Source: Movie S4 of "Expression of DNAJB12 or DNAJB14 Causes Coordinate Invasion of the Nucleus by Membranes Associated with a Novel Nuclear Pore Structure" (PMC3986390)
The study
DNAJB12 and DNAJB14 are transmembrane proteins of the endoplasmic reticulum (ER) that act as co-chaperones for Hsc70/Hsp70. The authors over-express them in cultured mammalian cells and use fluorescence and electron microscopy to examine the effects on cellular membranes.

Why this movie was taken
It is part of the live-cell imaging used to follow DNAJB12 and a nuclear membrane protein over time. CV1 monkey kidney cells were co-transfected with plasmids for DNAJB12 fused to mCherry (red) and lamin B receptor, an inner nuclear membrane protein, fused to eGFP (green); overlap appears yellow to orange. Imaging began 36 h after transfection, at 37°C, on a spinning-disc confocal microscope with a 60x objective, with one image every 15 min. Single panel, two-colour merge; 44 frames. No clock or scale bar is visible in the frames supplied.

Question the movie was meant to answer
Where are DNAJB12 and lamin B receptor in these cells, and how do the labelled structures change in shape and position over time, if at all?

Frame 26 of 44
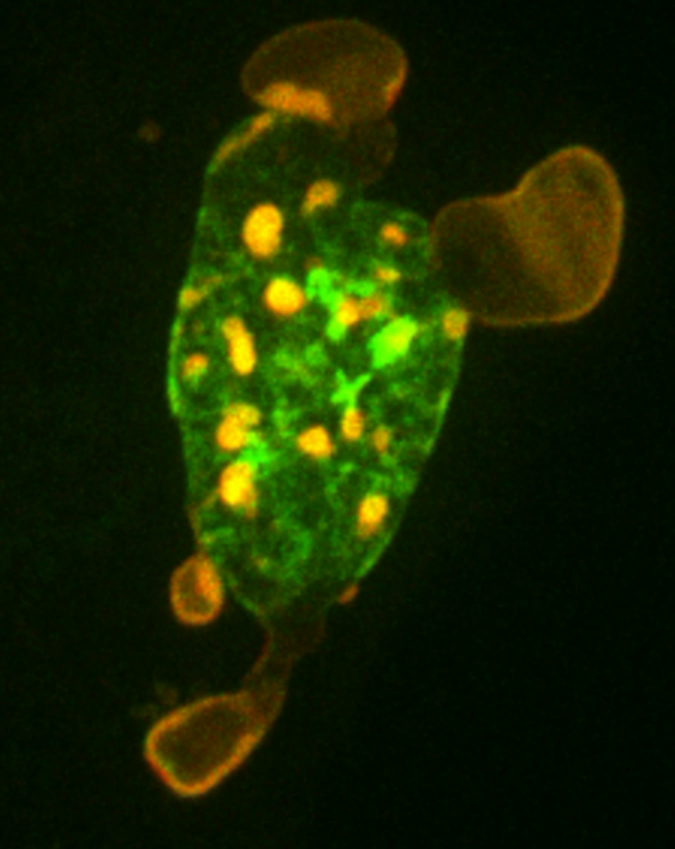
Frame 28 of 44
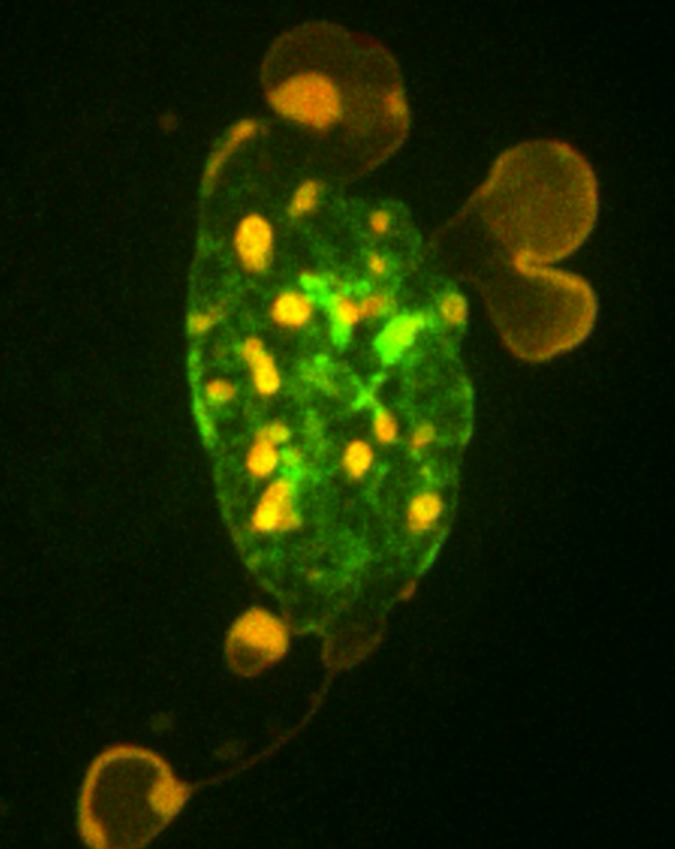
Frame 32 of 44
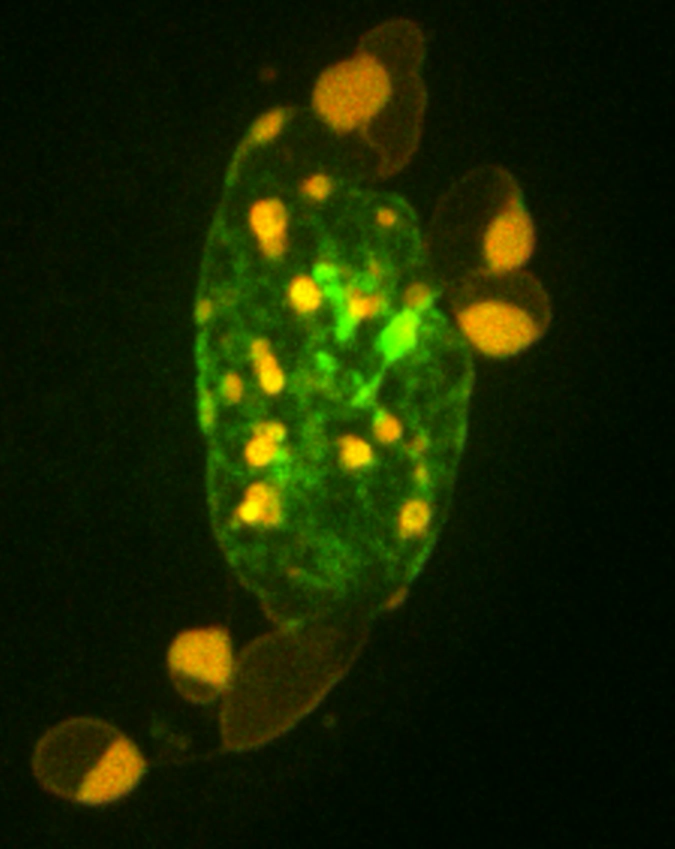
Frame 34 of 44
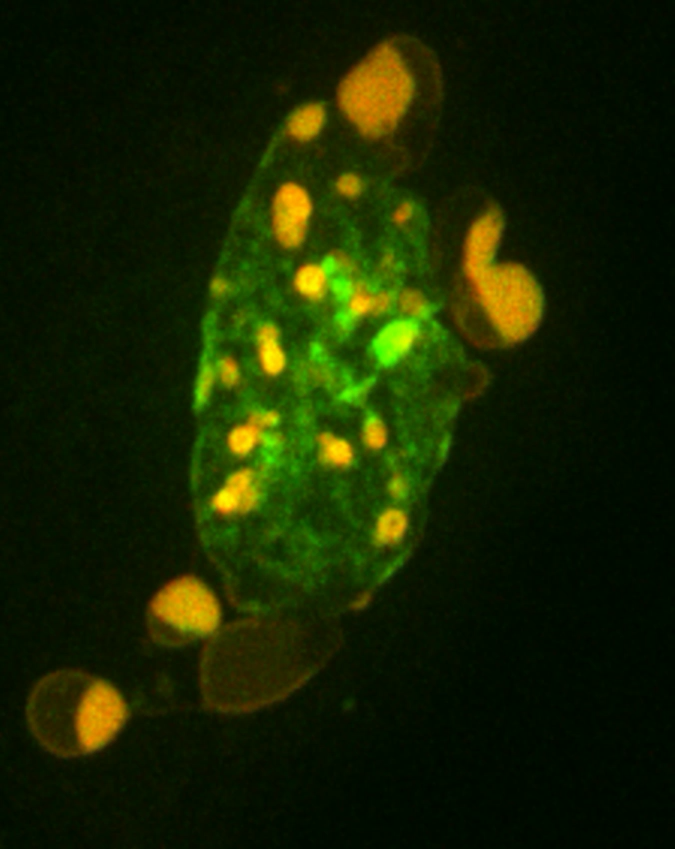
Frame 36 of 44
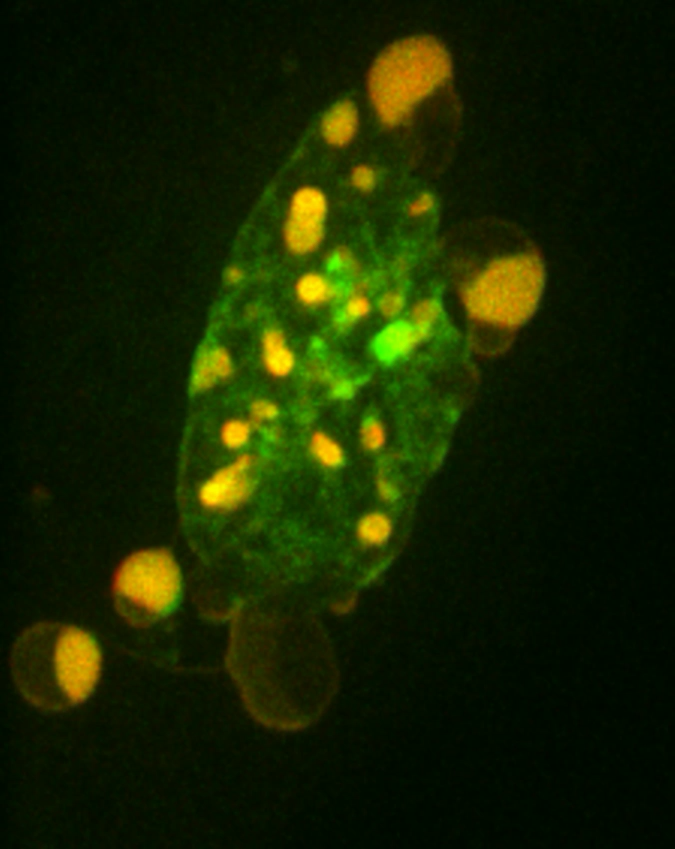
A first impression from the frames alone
Dense two-protein membrane domains dewet, form lenses, join and round up inside a thin-walled lobe. Frames show: dense material first lines a deep cleft (28-29), retracts into two lens-shaped masses (30-32), becomes one bent body (34), then a compact body (36), with a sharp boundary against thin wall throughout. Inference: this resembles a cohesive, slowly flowing phase with boundary tension that coexists with dilute membrane. Candidates are stacked ER-like membrane or a protein condensate wetting a membrane. The two lenses face each other across the cleft, so adhesion zippering of the folded lobe is a further possibility.

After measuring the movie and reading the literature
Dense membrane film gathers into lens-shaped masses
In four of five thin-walled balloons late on one nucleus of a cell making too much of two membrane proteins, a thin bright coating gathered into thick, sharp-edged caps or lenses, and in one balloon two lenses then appeared to join; whether the material is truly fluid was not tested.

No test of fluidity, three-dimensional joining or ultrastructure can be made from this movie, so mechanism stays open. What follows is one CV1 cell over-expressing DNAJB12-mCherry and LBR-eGFP, whose nucleus grows thin-walled lobes.

The image sequence the first reader described is there. In the lateral lobe a brighter coat already covers the distal wall at frames 23-28, with a sharp edge against dimmer wall, so it predates the cleft. Over frames 25-30 summed red stays between 1742 and 1884 k while the share in very bright pixels rises from 0 to 0.41, and both labels move together. Existing material gathers. The coat is one body at frame 29, two lenses in frames 30-33 and one body at 34; the weakest link rises from dim-wall level, 49-61, to 180, with dense area nearly kept, 6201 to 5816 px.

Four of five late lobes turn a lining or rim into a cap or lens; the bottom lobe stays dim. Only one of the four shows separated masses becoming one. None of three other movies repeats it: S2 and S3 lack such lobes, and S5's bright balloons touch for hours, then part. Two capped lobes here also touch without merging.

Several results cut against a simple liquid. The body re-bends at frame 38 and thins to a crescent by 44. Core brightness differs by 10-20% between lobes. Total signal rises about 50% in the small left lobe and 13% in the top lobe, so delivery contributes there. The lateral lobe loses 21% of signal and a third of its area over frames 28-33 as lenses thicken, so collapse may help shape them. A bridge outside the imaged depth could explain the apparent join.

I favour packed ER-type membrane beside plain membrane. The paper's micrographs show packed tubes and whorls, rarely cytoplasmic, in HeLa cells; related OSER can hold mobile protein, though one OSER-like case is immobile. A condensate wetting the wall gives similar shapes in vesicles and is not excluded.

The paper prints a still of this stage (Fig 7B) and describes billowing and partial retraction, not the gathering or the join. What is new is that sequence, in one cell; its ingredients are known.

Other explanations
1. Protein condensate inside the lobe wetting its membrane, about 15%. For: lens shapes resemble partial wetting of vesicles. Against: both markers are transmembrane and DJANGOS are membranous by EM in HeLa. Not excluded.
2. Collapse or folding of a deflating lobe with the coat piling up or zippering, no special phase, about 20%. For: lateral lobe area falls by a third over frames 28-33 as lenses thicken; the masses face each other across the fold. Against: the bright/dim edge exists at frames 23-27 before collapse; the top lobe forms a rounded mass while its area stays about 18-22k px over frames 25-31.
3. One body throughout, seen at changing angle or depth, about 5% for the whole sequence; about 35-40% for the join step alone. For: continuous at frame 29, bent again at 38, z handling of the movie not stated. Against: weakest link at dim-wall level in four successive frames.
4. New delivery as the only cause: not supported for the lateral lobe over frames 25-30, but delivery does contribute in the left and perhaps top lobes. Saturation and display scaling: rejected for the lateral lobe. Focus drift or retraction may explain the late loss.

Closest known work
Nearest opened: PMC3986390 (source), same cell and billows, with a still; what is left as new is only the time sequence of coat to lens within a lobe and the single apparent join.
PMC8430881 (passages opened): large, dynamic HMGR-induced OSER joined to ER strands; same class of dense ER domain; coat-to-lens change in a thin-walled nuclear lobe not seen in passages.
PMC2737311 (passages opened): calnexin OSER with mobile protein, also with monomeric mCherry; no lens formation in passages.
PMC3618057 (passages opened): OSER-like YFP-Langerin stacks immobile by FRAP; fluorescent-tag oligomerisation is a caution for LBR-eGFP.
PMC10203268 (passages opened): condensates partly or fully wetting giant vesicles; same geometry, in vitro, protein droplet.
PMC2173526 (Snapp 2003; not opened, seen as a reference): low-affinity ER stacking; a lead only, and it may hold closer live data.

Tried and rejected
Saturation and repeated frames: rejected for the lateral lobe. Delivery as the source of the lateral lenses: rejected over frames 25-30 only. Bleaching as the cause of late loss: unlikely, since the top lobe total is 1353-1392 k over frames 33-36 while the lateral lobe falls from 1495 to 967 k. Equal density across lobes: claimed at first, now withdrawn because cores differ by 10-20%. Contact angles: not measured. Physical sizes: not used; the figure's scale bar would make this nucleus about 70 um long by eye (inference). Whole-lobe masks merge neighbours in some frames (for example 21-24 and 34); those totals are not used. Checks also pick up nuclear objects and the top lobe; those entries are not used.

